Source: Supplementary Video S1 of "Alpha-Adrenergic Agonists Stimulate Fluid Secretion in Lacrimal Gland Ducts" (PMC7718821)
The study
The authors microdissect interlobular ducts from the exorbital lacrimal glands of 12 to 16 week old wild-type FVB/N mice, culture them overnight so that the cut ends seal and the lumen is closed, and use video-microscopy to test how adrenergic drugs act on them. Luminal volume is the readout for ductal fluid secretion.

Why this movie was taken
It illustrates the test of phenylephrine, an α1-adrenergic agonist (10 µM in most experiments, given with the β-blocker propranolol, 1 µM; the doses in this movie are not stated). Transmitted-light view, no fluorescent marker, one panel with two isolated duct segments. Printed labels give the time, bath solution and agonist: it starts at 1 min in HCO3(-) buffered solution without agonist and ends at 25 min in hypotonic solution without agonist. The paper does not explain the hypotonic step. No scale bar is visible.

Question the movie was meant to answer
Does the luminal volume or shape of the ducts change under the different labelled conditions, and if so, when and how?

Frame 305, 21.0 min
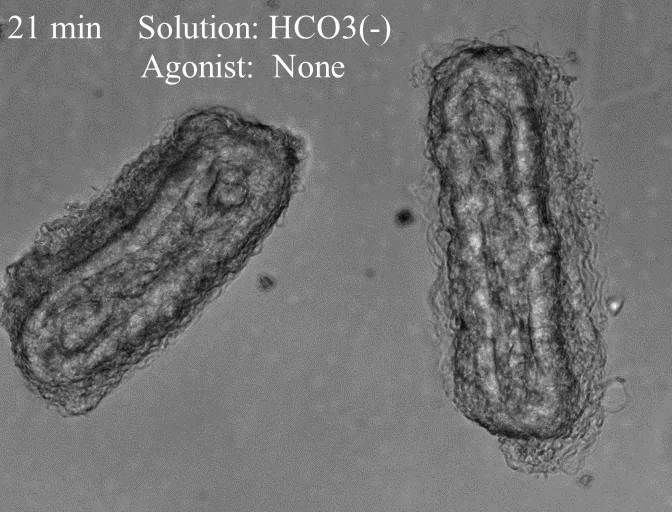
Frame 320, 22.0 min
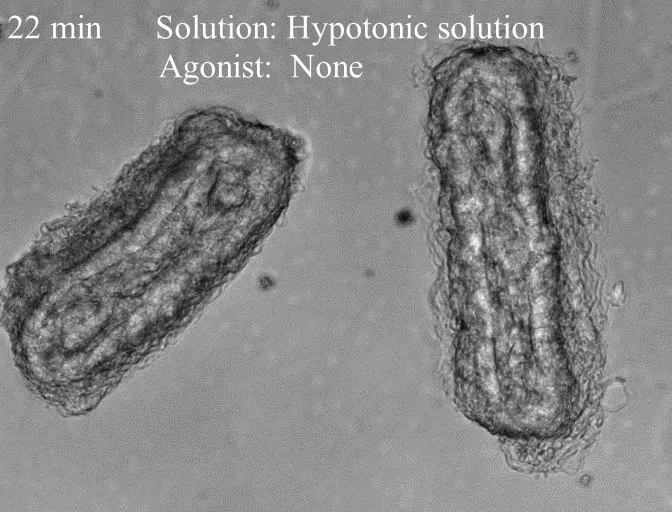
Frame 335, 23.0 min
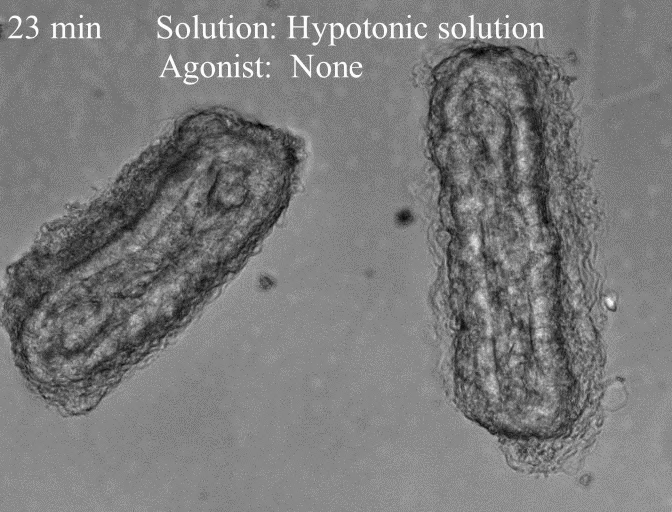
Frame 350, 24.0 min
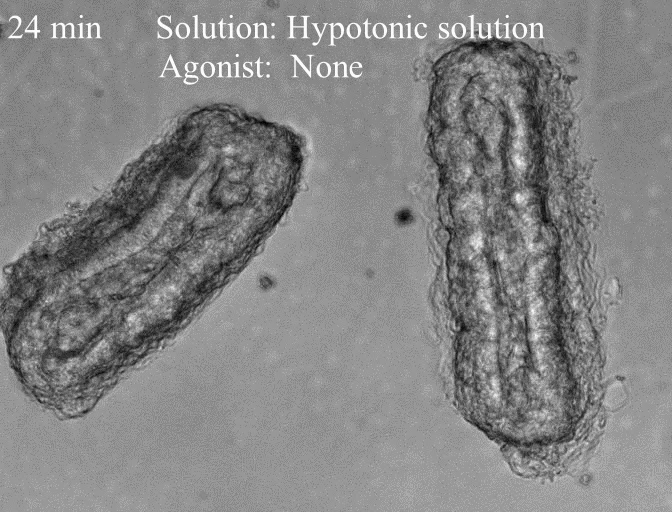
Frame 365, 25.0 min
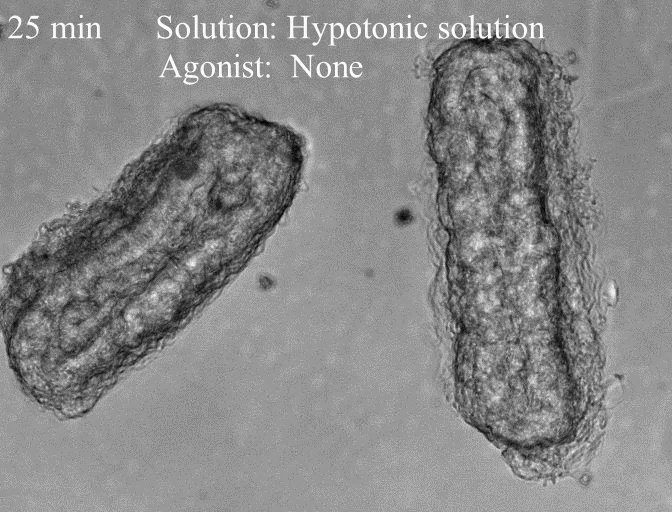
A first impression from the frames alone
Hypotonic bath narrows the visible lumens instead of filling them. Seen: at 24 to 25 min the walls thicken and the left lumen loses the width it had held since phenylephrine. The right lumen narrows and its borders then become untraceable. Known: water should enter cells and lumen from a dilute bath, and earlier notes cite luminal volume rising in such ducts. Inference: basolateral water entry may outrun apical exit, so the cells swell into the lumen first. Leak or absorption of luminal fluid is another possibility. The movie ends before any refilling could be seen.

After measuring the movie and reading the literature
Dilute bath thickens duct walls, narrows visible lumen
In 2 of 2 sealed mouse tear-gland ducts in one movie, a dilute bath made the duct longer while the channel seen in the focal plane became narrower instead of filling, though whether it really lost volume could not be tested.

What cannot be tested comes first: luminal volume, because there is one focal plane; and repetition, because there are two ducts in one movie. Cause and mechanism are inference.

A sealed duct placed in dilute medium should take up water. The first reader saw the visible lumens narrow instead, and this holds in 2 of 2 ducts. The movie is a slide show of about 21 stills; only four carry the hypotonic label and only the last two show a change.

Between 23 and 24 min the right lumen narrows by 6.2 ± 0.4 px of about 42, at 13 of 13 stations, while outer width changes by 0.4 ± 0.5 px. The wall therefore thickens inward. The same measure sees phenylephrine widen this lumen by about 7 px, a built-in positive control, and the hypotonic step cancels that gain. The left lumen narrows less, by 2.5 ± 0.4 px at 24 min (6 of 6 tracked stations) and 6.5 ± 0.5 px at 25 min (4 of 4 tracked of 7). Both ducts and their lumens lengthen. Debris stays put and blurring cannot imitate the shift.

Some measurements speak against a simple account. A cruder tracker gave mixed signs in the left duct, and valley tracing followed only one of its borders. At 25 min the right border fades; 5 of 13 stations track, so narrowing there is unproved. The left outline moves outward by 1-2 px in places.

The simplest explanation is osmotic swelling of duct cells inside an outline that widens little. The first reader's idea that basolateral entry outruns apical exit fits the mainly basolateral AQP4 in these ducts, although losing AQP4 did not alter permeability. It is also incomplete: a sealed lumen holds incompressible fluid. The measured lengthening, about 2.6%, is too small to absorb a 15% loss of width, so fluid must have left or the lumen become deeper. One plane cannot say which. Agonist removal alone is unlikely, since widths held from 21 to 23 min.

The source paper does not mention the hypotonic step in its text, solution table or five figures. A pancreatic-duct paper uses one as an integrity check. The nearest work, from the same laboratory, reports luminal volume rising after halving osmolarity; these two ducts appear to go the other way. Earlier phenylephrine, optical sectioning or a leaky seal could explain that. Fast swelling of duct cells is known. This is a useful caution about an assay more than a discovery.

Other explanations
(1) Redistribution in depth, volume kept: the lumen becomes taller while its in-plane width drops. For: one plane; a depth gain of about 15% would suffice; the lumen does lengthen. Against: in-plane outer width does not fall. Cannot be tested. About 35%, compatible with cell swelling. 
(2) Leak through seals or junctions. For: the phenylephrine gain is lost within about 1 min and contrast fades at 25 min. Against: no rupture or outflow seen; ends stay closed. About 15-20%. 
(3) Absorption after agonist removal at 21 min: widths hold at 21, 22 and 23 min in 2 of 2 ducts. About 5% alone. 
(4) Focus or drift: debris fixed, rim sharp, right border crisp at f350, blur moves the measure at most 0.6 px. About 5% for f350; tilt, defocus or refractive change stay open for the f365 fading. 
(5) Splice or label error: delay after the label resembles the lag of about one image with phenylephrine (label 6 min, partial at 7, full at 8). Low.

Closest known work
Nearest: PMC11114615 (opened), same lab and model. Halving bath osmolarity (290 to 145 mOsm), imaged every 5 s, gave a swelling response quantified as an INCREASE in relative luminal volume (Pf 43.7 WT, 46.5 AQP4 KO µm/s). Same: hypotonic step on sealed ducts, video-microscopy. Different: direction of the lumen; no earlier phenylephrine stated. I read its text, not its Fig. 4. Left as new: the projected lumen narrowing in 2 of 2 ducts after phenylephrine. 
PMC6052342 (opened): pancreatic ducts given hypotonic solution at the end to check wall integrity; non-responders excluded. Probably why the step is here. 
PMC2809319 (opened): collecting-duct cells swell >60%, tau 0.65 s, in 50% diluted PBS. Different: kidney, no lumen measurement. 
From memory only: swelling cells can encroach on kidney tubule lumens; no open paper found.

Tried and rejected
Texture-mask areas followed illumination and were dropped. Fixed-window tracking of the left borders gave inconsistent signs and valley tracing worked on one side; windows placed on the borders read at each station replaced them (which then stopped with an error on the left outer edge; that edge was redone). Defocus and drift rejected for f350. Agonist wash-out alone rejected by constant widths at 21-23 min. One search was refused because the allowance was used up.

